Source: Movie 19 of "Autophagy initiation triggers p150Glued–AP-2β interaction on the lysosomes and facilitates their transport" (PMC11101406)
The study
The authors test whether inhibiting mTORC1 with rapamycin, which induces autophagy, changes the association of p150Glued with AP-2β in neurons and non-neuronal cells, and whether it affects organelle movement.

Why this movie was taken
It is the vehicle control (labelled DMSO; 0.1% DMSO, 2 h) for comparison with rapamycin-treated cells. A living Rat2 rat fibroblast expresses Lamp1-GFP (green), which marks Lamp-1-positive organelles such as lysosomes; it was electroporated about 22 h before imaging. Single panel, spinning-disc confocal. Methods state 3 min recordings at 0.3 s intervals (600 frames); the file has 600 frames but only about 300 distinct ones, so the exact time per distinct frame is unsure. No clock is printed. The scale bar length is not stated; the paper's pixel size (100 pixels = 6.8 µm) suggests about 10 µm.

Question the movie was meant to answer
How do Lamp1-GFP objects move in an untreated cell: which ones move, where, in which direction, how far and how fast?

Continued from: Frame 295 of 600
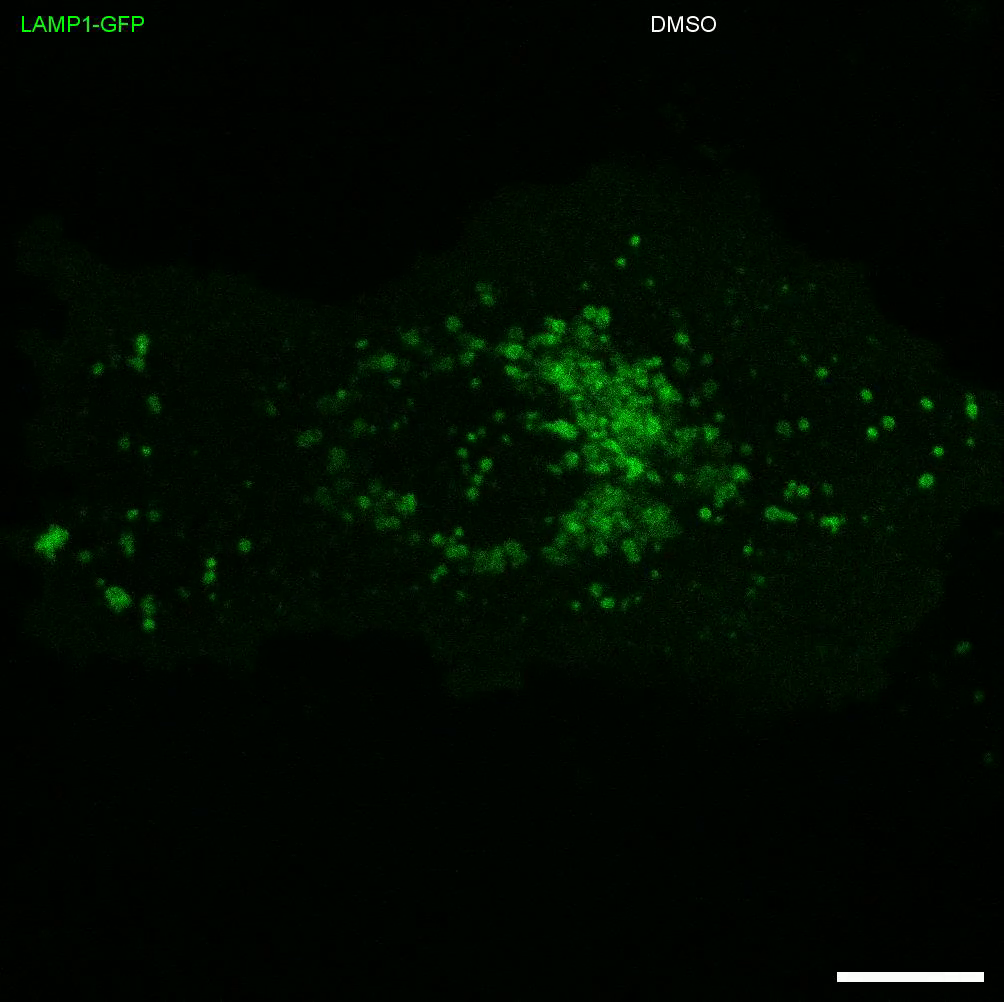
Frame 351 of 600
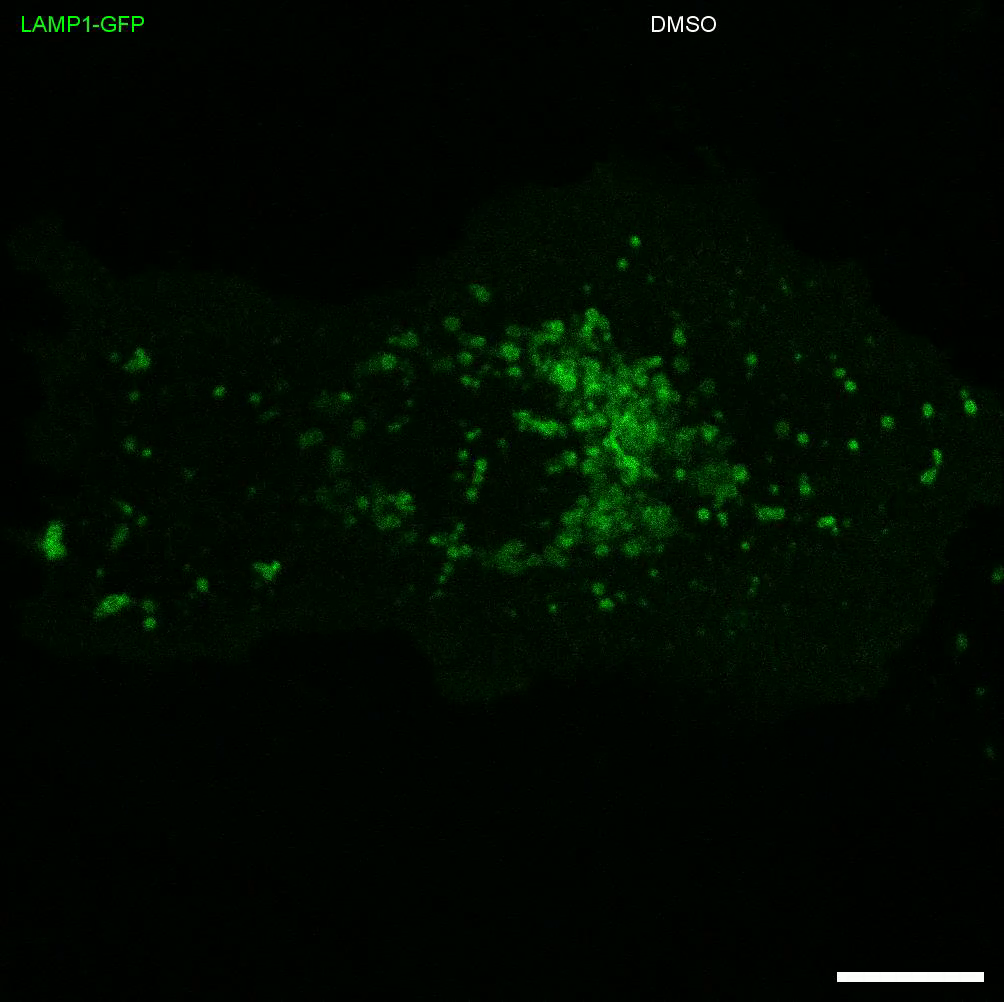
Lysosomes and late endosomes between the far end and the nucleus now make several long inward runs, and meetings do not simply stop transport. One member of a Lamp1-GFP pair moves about 2 µm inward and joins a body ahead of it; the joined structure then advances about 2 µm farther before stalling. The other member starts the same way but reverses outward, which argues against bulk flow. Late in the interval a dim organelle leaves the far-end groups, runs about 7 µm inward at roughly 2 µm/s, passing another body on the way, and stops against the joined structure, giving it a branched shape. Higher up, two organelles follow one line inward from the far end, about 5 and 6 µm, each with a burst close to 2 µm/s. Successive runs on one path suit dynein–dynactin on shared microtubules, though no tracks are labelled.

At the nuclear-facing edge of the cluster, a rod reaches about 1 µm farther toward the nucleus, then shortens. Motors could draw out such a tubule, though neighbouring organelles lining up would look similar.

The marginal far-end groups change shape without dispersing, most near-end bodies shift 1.5 µm or less, and the main pool stays put.

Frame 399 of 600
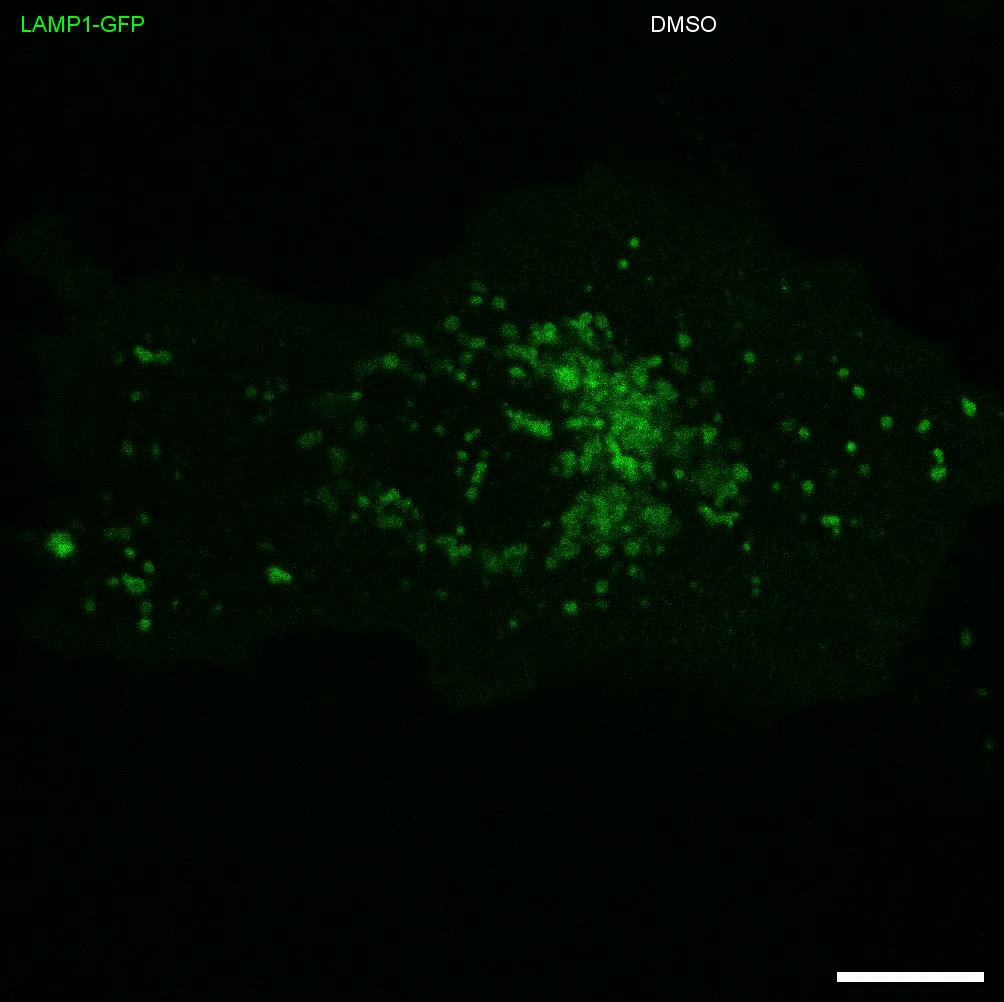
Organelles at the juxtanuclear pool's margin are still travelling one by one, and one run ends in a new contact. The Lamp1-GFP rod on the near-end side of the cluster creeps inward by 2–3 µm, lengthening from about 2 to 2.4 µm on the way, then meets two small bodies at the cluster's edge. Together they form a curved chain or tubule. Slight stretching along the direction of travel suits dynein–dynactin pulling its leading membrane while the rear drags, but rearrangement of touching organelles could look similar, and fusion remains unproven.

Below the cluster, one of two adjacent bodies moves about 2.4 µm toward the far end during the first half of the interval, then stops; its partner hardly follows. Its motor is unclear because it passes alongside the pool.

The branched structure on the far side draws into a compact oval and shifts less than 1 µm inward, so its shape was temporary. Nearer the margin, one elongated far-end group appears to break into smaller bodies, while another rounds up. The main pool holds its place, and most near-end organelles move about 1 µm or less.

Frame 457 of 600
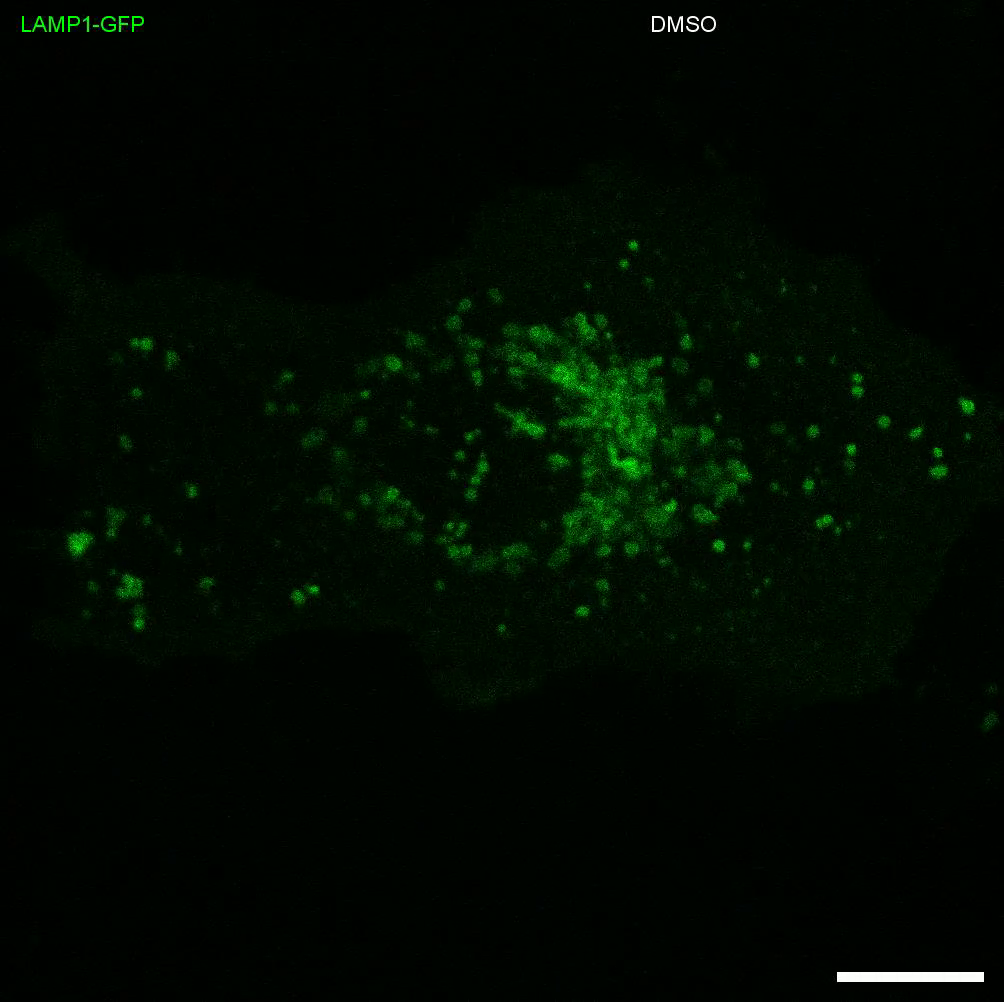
The compact Lamp1-GFP oval travelling inward on the far side now proves to be several lysosomes or late endosomes held in loose contact. It resolves early into three: a dimmer member, perhaps the late arrival, is drawn outward and leaves, moving about 4 µm toward the far end, while two brighter bodies close up, part again and finally lie side by side. This pair advances about 2 µm inward, mostly late in the interval, so contact does not stop it moving. Repeated separation argues against the stable fusion considered earlier. Kinesin on the departing member and dynein–dynactin on the pair would explain the split.

At the cluster's near-end margin, the curved chain also proves temporary: a round body parts from it and moves about 2 µm away, a thin tail at its inner end disappears, and the rest shortens. Touching organelles separating or fission of a tubule would both fit.

Toward the far end, another organelle runs about 3.5 µm inward. One elongated group separates by about 2 µm, while the brightest clump shifts about 1.2 µm inward and the cell margin outside it draws in by nearly as much. The rod facing the nucleus keeps its place but gains a thin tip, perhaps drawn out by motors. The main pool stays put and most near-end bodies move 1 µm or less.

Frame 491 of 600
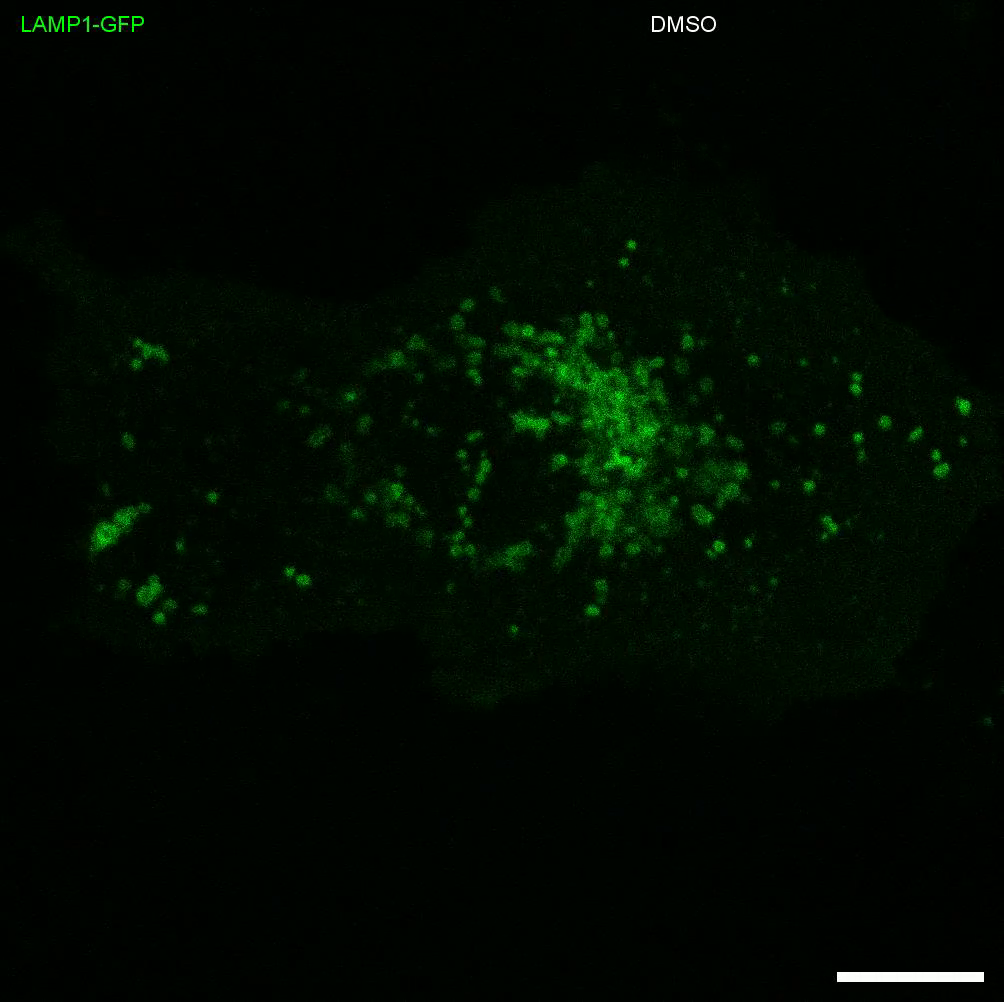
The far-end margin of the fibroblast begins to retract quickly, carrying lysosomes inward together, unlike the one-by-one runs seen so far. The edge, outlined by diffuse Lamp1-GFP, draws in by about 1.5–3 µm around the lower corner, nearly all of it in the last 5 s, while the middle of the margin has only begun to move. The bright clump creeps at first, then moves with the edge, for about 1.5–2 µm in all. It lines up with smaller bodies on its inward side to form a rod about 5 µm long. A group below it and several nearby organelles move about 1.5 µm the same way, although at least two others farther from that edge barely shift. Edge and organelles moving together points to retraction of the cell body, with its cytoskeleton, rather than many independent dynein–dynactin runs.

Higher at that end, one organelle drifts about 2 µm over the interval to join a small group. Between there and the nucleus, the travelling pair swivels, its smaller member swinging round the larger without lasting separation, which suits a flexible tether. The nuclear-facing rod loses its thin tip, so that extension was transient. The main pool stays put, and most near-end bodies move 1 µm or less.

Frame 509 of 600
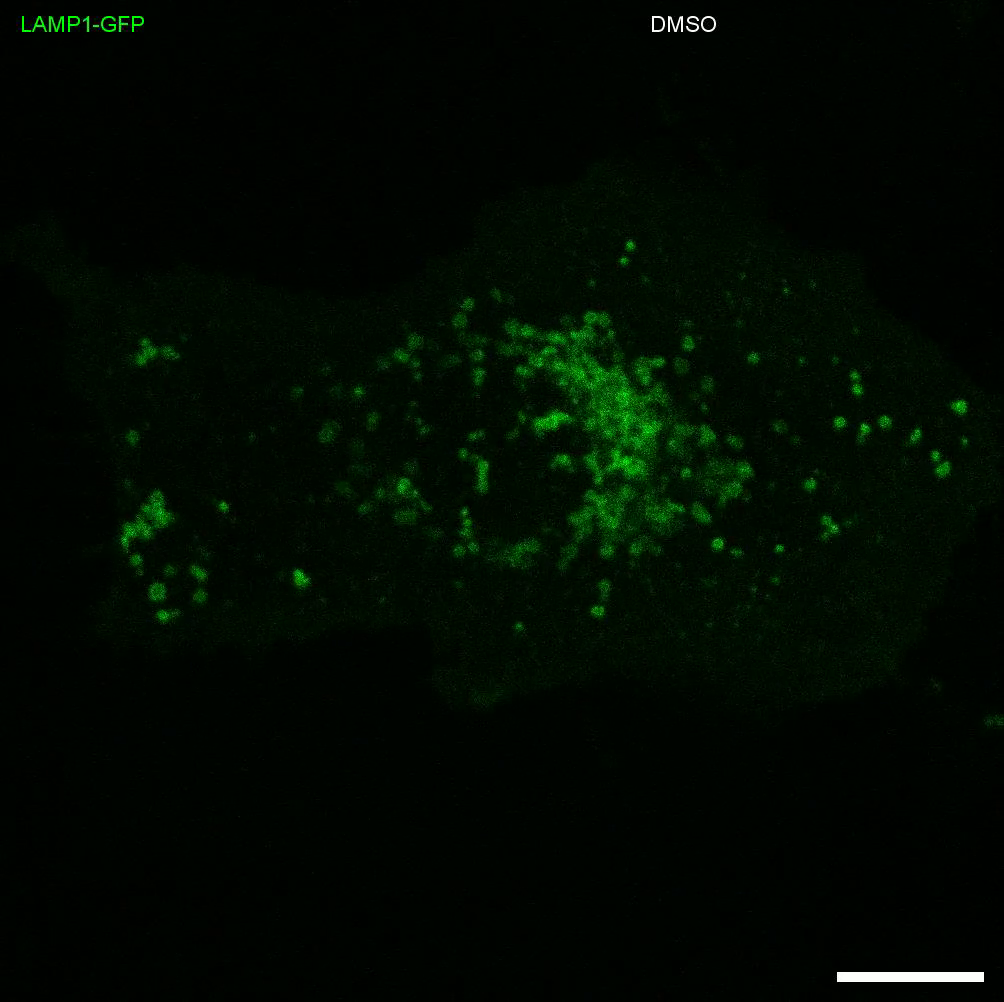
The far-end margin of the fibroblast snaps inward, carrying nearby lysosomes with it. In about 5 s the middle of the edge, outlined by diffuse Lamp1-GFP, jumps 3.5–4 µm, at roughly 1 µm/s in its fastest phase, while the upper corner stays fixed and becomes a tapering process. Thin strands remain outside the new edge, probably retraction fibres still attached to the substrate. An abrupt jump after slow creep suits adhesions letting go and tension recoiling the cytoplasm; fibroblast tails are known to retract abruptly, often passively as adhesions release (PMC10881163), but no adhesion marker shows it here.

The rod-shaped lysosome group moves about 2 µm with the edge, mostly in the first two-thirds of the interval, and loosens into a broader cluster. The group higher on that side barely shifts because it lies well inside the margin and near the fixed corner.

Just below, a small body leaves a larger one and travels roughly 2 µm inward while the larger follows less than 1 µm, which suggests motor pulling as well as shared drift.

The travelling pair closes into one compact structure, although fusion remains unproven. The nuclear-facing rod draws about 1 µm back toward the juxtanuclear pool, which stays put.

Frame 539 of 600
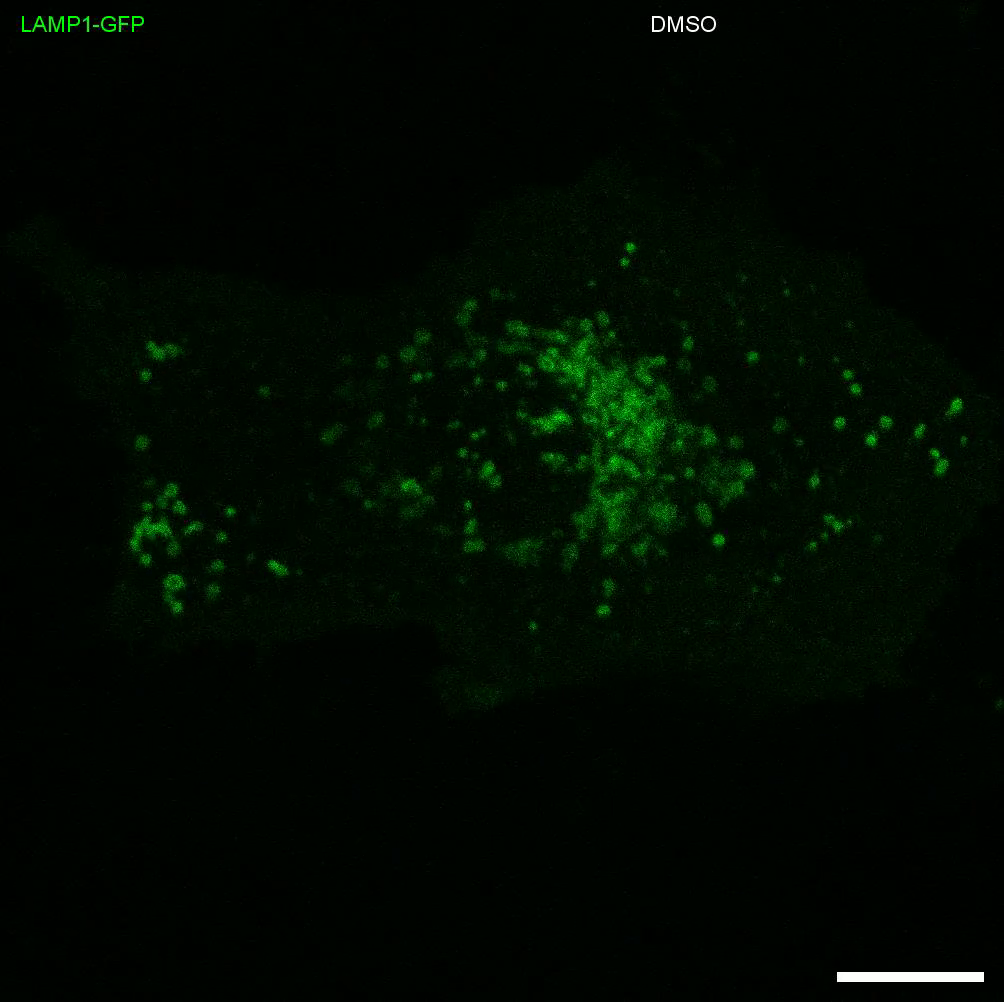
The retraction at the far end of the fibroblast continues more slowly: the margin draws in by roughly another 0.7 µm on average over about 9 s. The Lamp1-GFP group in the corner and bodies below it drift about 1 µm inward, less than in the shorter previous interval. The upper group and the isolated body between them now shift the same way by about 0.7–1 µm, so organelles deeper in the cell have begun to follow the edge. The corner group also loosens, with small bodies spreading along its inward side, which shared retraction alone would not explain.

The travelling pair reverses: it lingers, then moves about 1.6 µm outward, stretching along its path. Because it moves against the neighbouring drift, bulk flow is unlikely; kinesin taking over from dynein–dynactin is plausible. Another body farther up appears to go about 2 µm outward.

Beside the nucleus, an upright rod resolves into rounded bodies, by fission or separation of touching organelles. The main pool stays put.

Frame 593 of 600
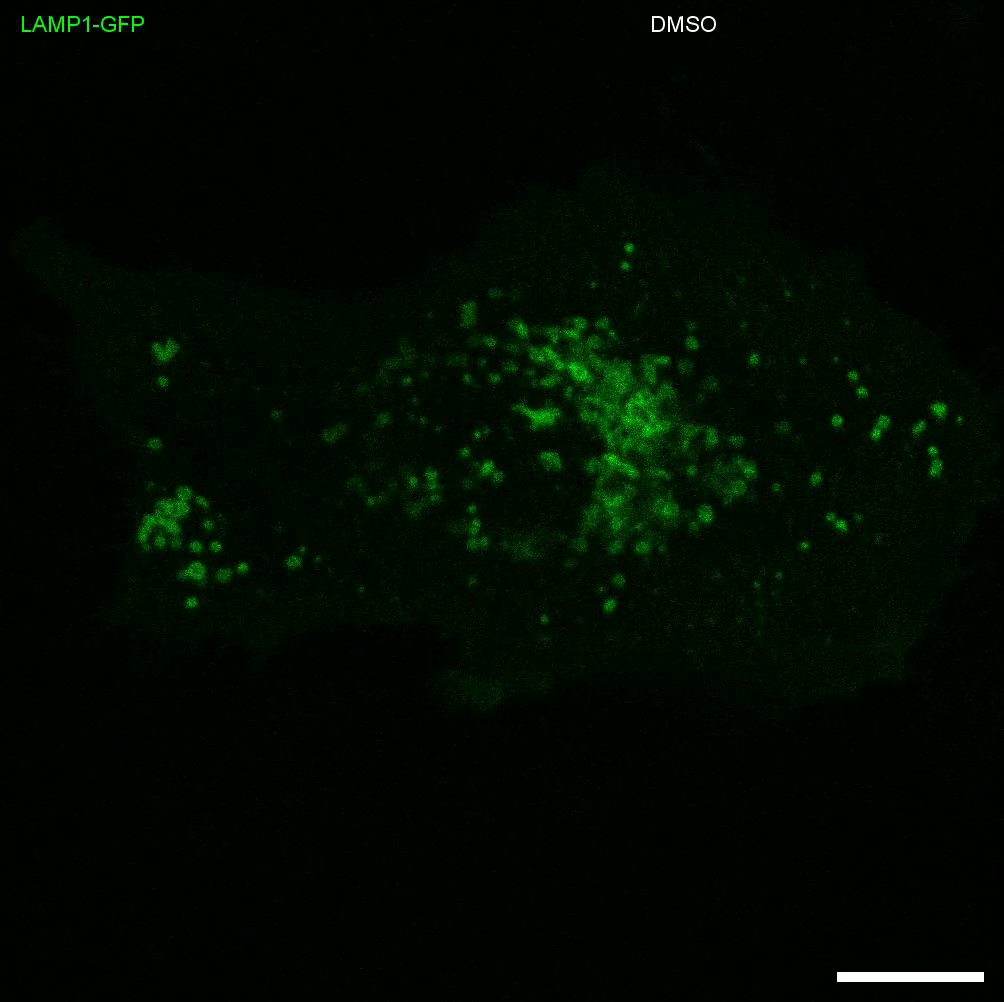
The travelling pair on the far side of the fibroblast finally separates, with motors probably pulling its two lysosomes or late endosomes opposite ways. The Lamp1-GFP structure first creeps outward and stretches, then resolves into two bodies. One continues toward the far end while the other reverses toward the nucleus, covering about 1 µm in its fastest phase and leaving them about 3.5 µm apart. Kinesin and dynein–dynactin acting on separate organelles would explain this. It weakens the case for fusion, although fission of a joined structure remains possible.

Much of the far margin's population drifts another 0.5–1.4 µm inward, consistent with continued retraction. One small body instead moves nearly 2 µm outward, against the drift, to the corner group, which packs together again.

At the near end, two neighbours close into contact and another shifts about 1 µm inward. The juxtanuclear pool stays put, so this DMSO-treated cell ends with individual runs and local drift around a stable reserve.

